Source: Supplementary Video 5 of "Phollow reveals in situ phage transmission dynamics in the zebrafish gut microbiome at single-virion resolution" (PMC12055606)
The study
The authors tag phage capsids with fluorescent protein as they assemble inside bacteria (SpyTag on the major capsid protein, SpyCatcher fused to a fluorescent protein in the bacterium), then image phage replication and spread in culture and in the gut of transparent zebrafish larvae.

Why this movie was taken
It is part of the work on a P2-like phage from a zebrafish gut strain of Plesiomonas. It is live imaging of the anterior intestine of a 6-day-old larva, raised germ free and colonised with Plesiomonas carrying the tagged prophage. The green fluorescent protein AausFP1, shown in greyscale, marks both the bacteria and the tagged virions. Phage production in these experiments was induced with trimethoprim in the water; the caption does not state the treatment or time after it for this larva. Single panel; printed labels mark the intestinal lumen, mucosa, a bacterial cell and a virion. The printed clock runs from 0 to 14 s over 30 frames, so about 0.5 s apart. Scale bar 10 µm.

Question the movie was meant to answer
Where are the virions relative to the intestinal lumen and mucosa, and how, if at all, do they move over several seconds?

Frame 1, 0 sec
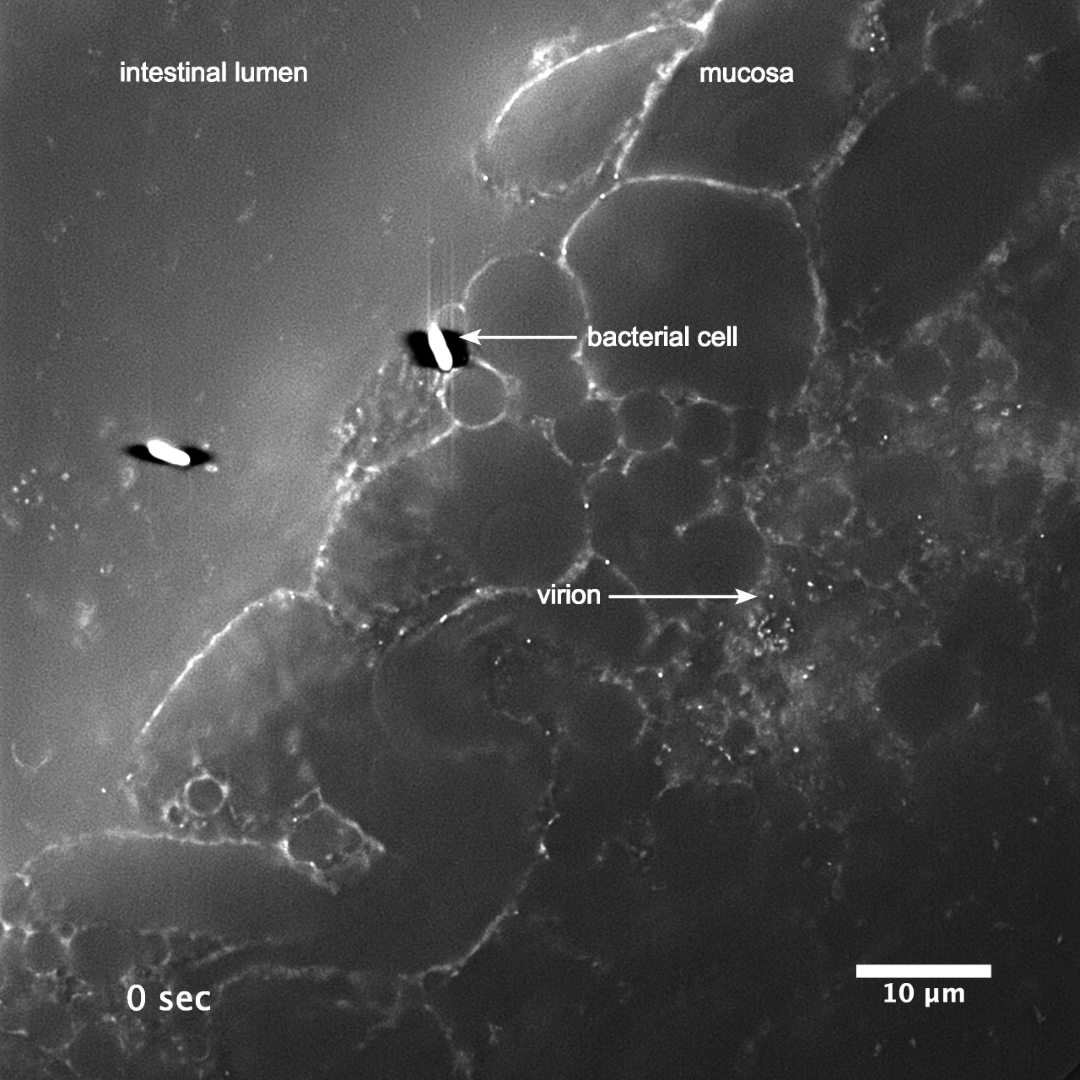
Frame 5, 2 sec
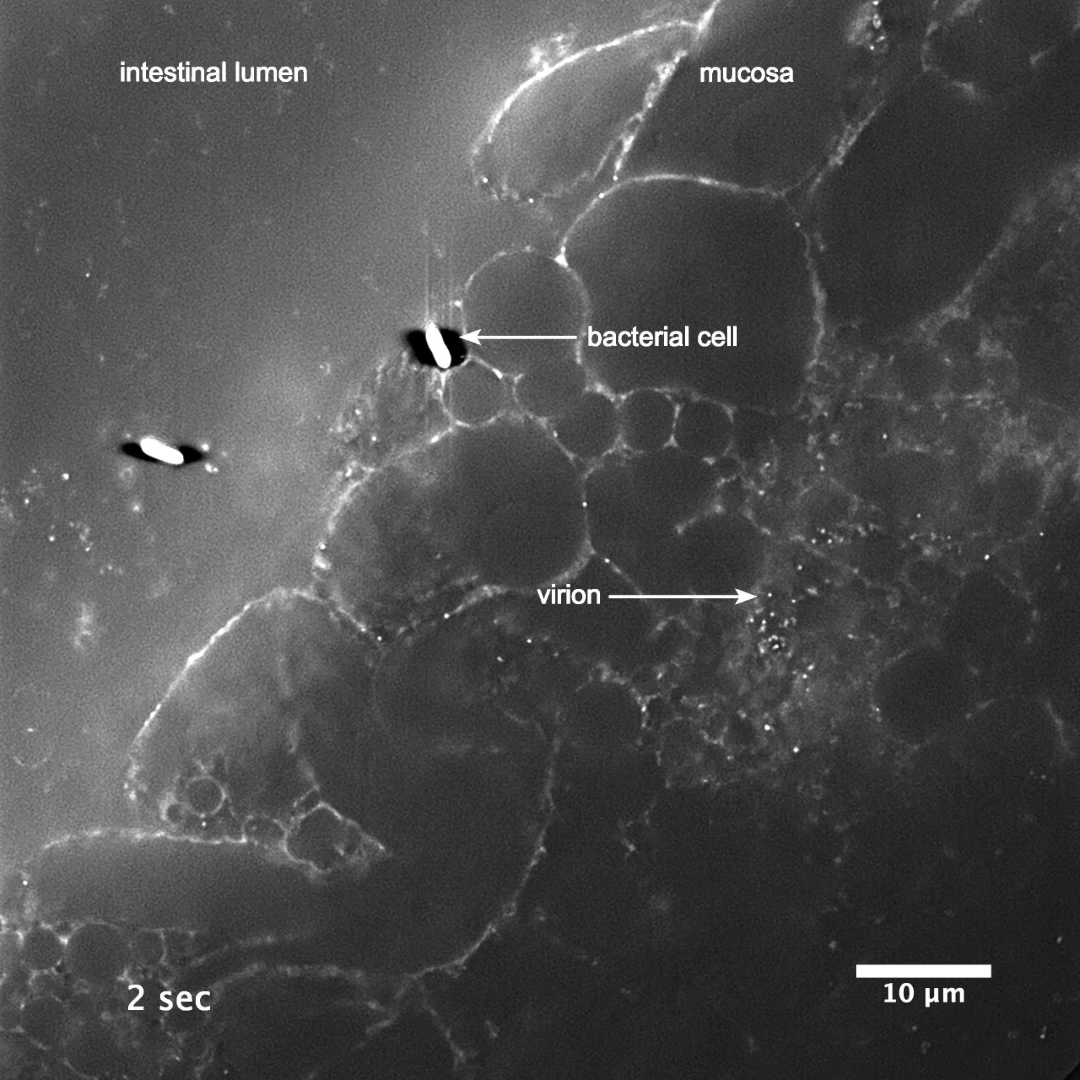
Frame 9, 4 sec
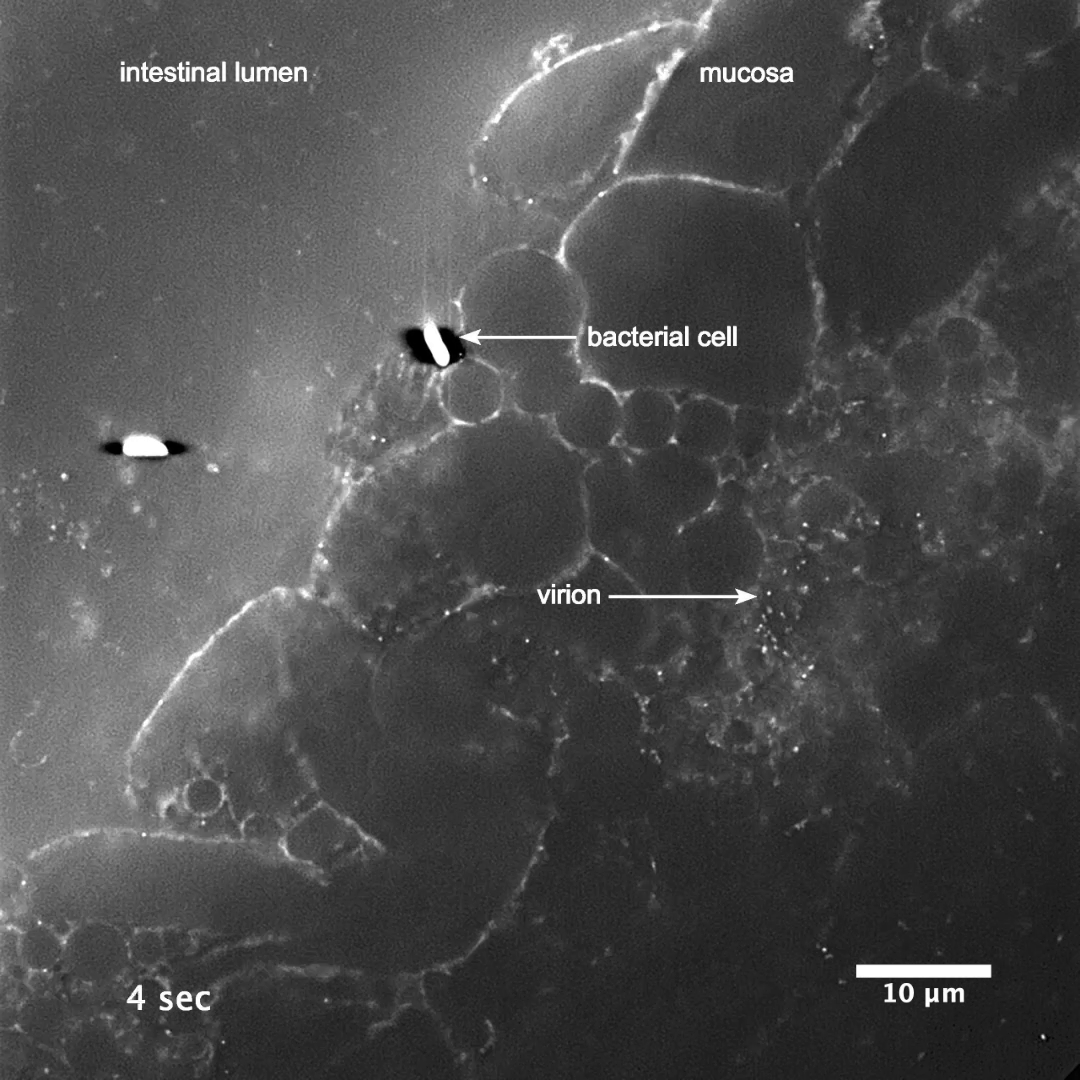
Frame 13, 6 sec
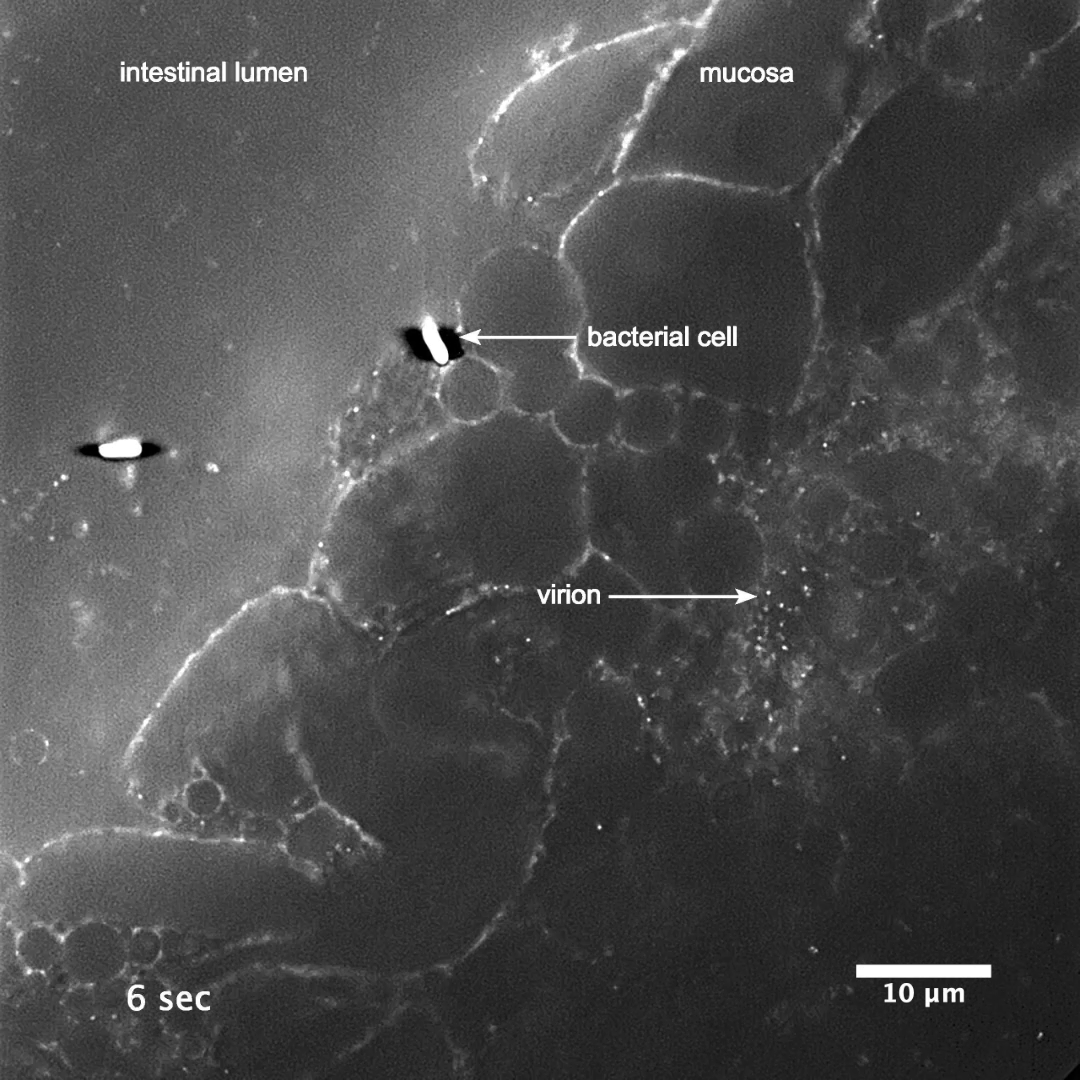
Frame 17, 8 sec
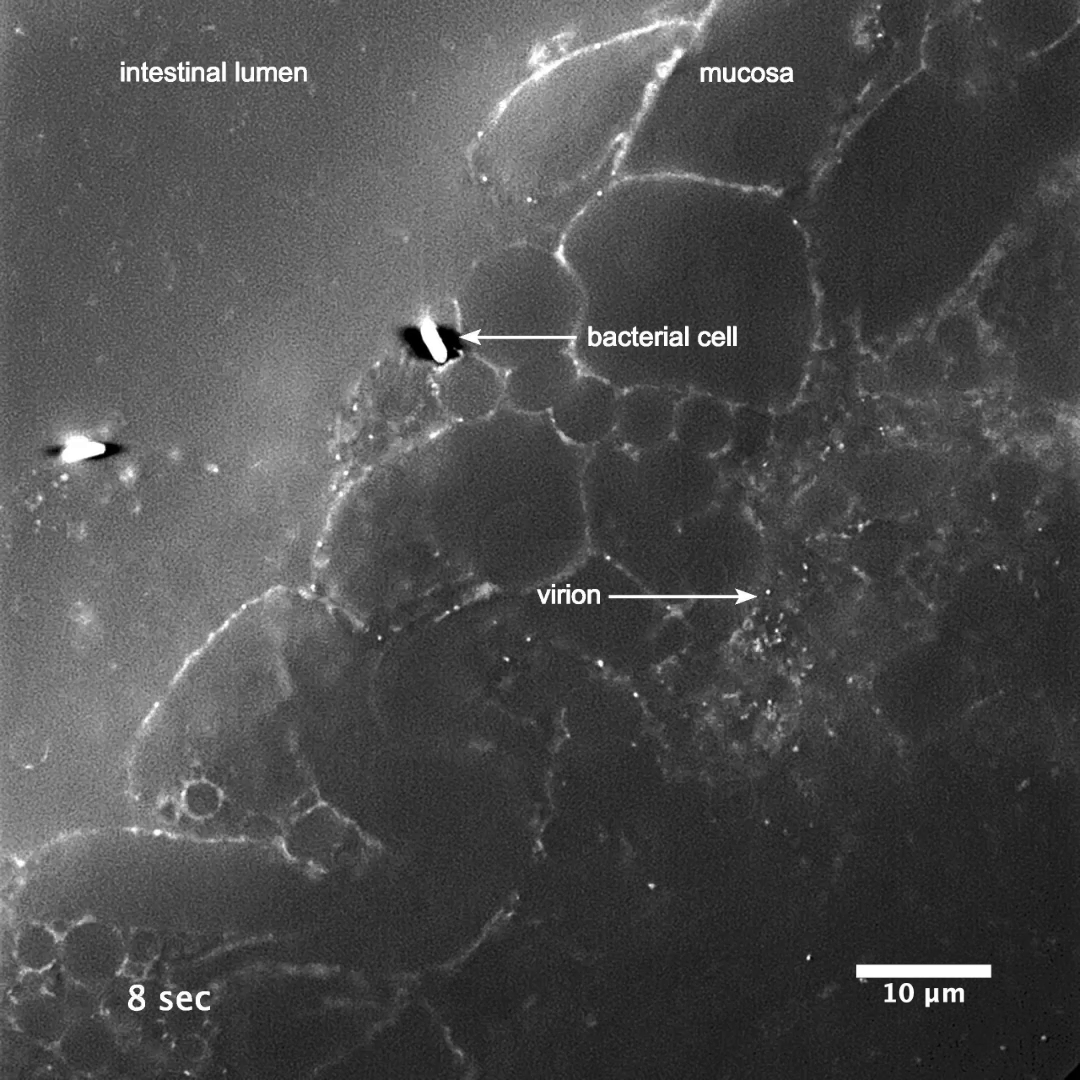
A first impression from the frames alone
The densest puncta jostle inside a bounded patch, with fixed particles beside mobile ones, as inside a compartment. Seen: bright puncta change arrangement between half-second frames yet remain in one patch for 14 s, roughly 30 µm from the visible luminal edge, while the labelled virion and a marginal punctum hardly move. Inference: the boundary resembles a compartment more than open fluid. It may be a mucus-filled cleft, a host cell containing phage, or a cell with naturally mobile autofluorescent granules, for example a secretory cell or a granulocyte. The last option would mean that much of the patch is not phage. No host marker here separates these.

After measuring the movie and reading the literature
Jostling specks in a gut-wall patch
In one fish larva, bright specks thought to be virus particles reshuffle within about a second in a patch some 30 µm from the visible gut cavity and remain there for 14 seconds beside a few that barely move, but the motion is slow enough that the patch need not be a closed compartment.

Tests that would settle identity are missing: this movie has one channel, no host marker, no uncolonised or SpyCatcher-only live control, and no repeat. What follows concerns one patch in one larva.

Deep in the mucosa, some 30 µm from the visible luminal edge, a dense group of bright puncta is present in 30 of 30 frames. Within it, 31% of positions are still occupied after half a second, 13% after one second and about 5% after 1.5 s, corrected for chance; the half-second value is stable across five thresholds. Nearby, 3 of 23 bright spots stay put, and the authors' labelled virion drifts only about 0.45 µm over 14 s. Fixed spots are recovered every time by the same test. The first reader's observation is confirmed.

The inference of a compartment is weaker. A simulation of about 18 separate particles moving at about 0.05-0.1 µm2/s reproduces the turnover and spacing. At such a rate, particles would spread only about 2 µm in 14 s without any wall. Their staying together is therefore not proof of enclosure. The low variation in particle number, which had looked like a closed population, depends on the detection threshold. What remains is a sharp fall in density on the eastern side; to the north and south the puncta continue. Nor is motion special to this patch: 6 of 6 comparable tiles with enough puncta show similar turnover.

Because structured illumination merges successive exposures, moving objects can be misdrawn. A simple point model of one fast particle overlapped the observed persistence, but rendered models of one or two fast particles did not fit. Several slow objects are thus likelier, though puncta should not be counted as virions.

I favour phage or capsid debris in an epithelial cell at about 45%, because the paper shows the same phage in marked enteroendocrine cells, with static controls lacking the signal, and because such cells can take up luminal protein in zebrafish. Those phage images are from mid/distal gut. Mucus in an unseen cleft and labelled or autofluorescent host granules each stand at about 25%.

The paper already cites this movie for dynamic, apparently internalised virions. No figure examined measures the motion. What is left as new is a modest quantification. The deciding experiment is a live host-membrane reporter with the tag, beside a SpyCatcher-only larva, imaged widefield at 25 ms.

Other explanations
1. Mucus-filled cleft or goblet theca with partly trapped phage (about 25%). For: slow motion with a bound minority suits viscous material; the lumen cloud also mixes fixed and mobile puncta; turnover extends beyond the patch. Against: no link to the lumen in this plane, about 30 µm away; out-of-plane continuity not excluded.

2. Host granules or vesicles, autofluorescent or carrying free SpyCatcher label (about 25%). For: host outlines are bright in this single channel; the authors concede autofluorescence in liver controls; slow effective diffusion would suit vesicles (inference). Against: SpyCatcher-only controls show no such load in enteroendocrine cells, but those use mKate2, static images and mid/distal gut, so do not exclude it here.

3. One or two fast emitters drawn repeatedly by structured illumination (about 5% as main cause). Elyra 7 Lattice SIM with 25-ms exposures; SIM motion artefacts are published; lumen movers form short dot groups, on few pairs. Against me: a first point-only simulation with one emitter gave lag-1 persistence 0.17-0.35 at D = 1 µm2/s, overlapping the real 0.31, so persistence alone is not decisive. Rendered and detected as in the data, one or two emitters with 13 assumed exposures gave medians of 0.03-0.09 at D = 1-6 (largest single run 0.22) and spacing 0.60-0.63 µm, against 0.31 and 0.72. The simulation adds spots and does not perform SIM reconstruction; blur or haloes may still alter counts.

4. Drift, compression or bleaching as the source: rejected; fixed spots hold while the core reshuffles.

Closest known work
Nearest: PMC12055606 (the source; passages, Methods and figures opened): same movie and phage; already says virions are dynamic, mucosa-associated and apparently internalised. Left as new: only the numbers for one patch (turnover time, 3 of 23 fixed nearby spots, a partial boundary).
PMC5698557 (opened, passages): labelled T4 in cultured MDCK cells as puncta and diffuse clouds, membrane-bound particles by electron microscopy; in vitro, and asks for real-time microscopy.
PMC10602308 (opened, passages): T4 puncta in cultured cells, macropinocytosis; no second-scale motion in passages read.
PMC11906160 (opened, passages): live zebrafish gut, luminal mCherry in lysosome-rich, goblet and enteroendocrine cells, hardly in anterior enterocytes; protein, not phage.
PMC11621023 (opened, passages): SIM motion artefacts; method precedent for rival 3.
PMC6764938 (abstract only): virions in mucus divide into diffusing and immobilised classes; other virus.

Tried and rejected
Drift and repeated frames: rejected. Bleaching-scaled noise: real (SD 2.5 to 5.7) but lag-1 matching is steady over thirds. Lattice periodicity in the core: no secondary ring. Low count variance as proof of a closed population: withdrawn, threshold-dependent. Fourteen-second persistence as proof of confinement: withdrawn, slow motion suffices. Spread of core positions: limited by the counting box. Patch as uniquely mobile: rejected, 6 of 6 tiles. One or two fast emitters: point-only model overlapped the data, rendered model did not fit; a first run of it crashed. Literature searches gave no identical report.

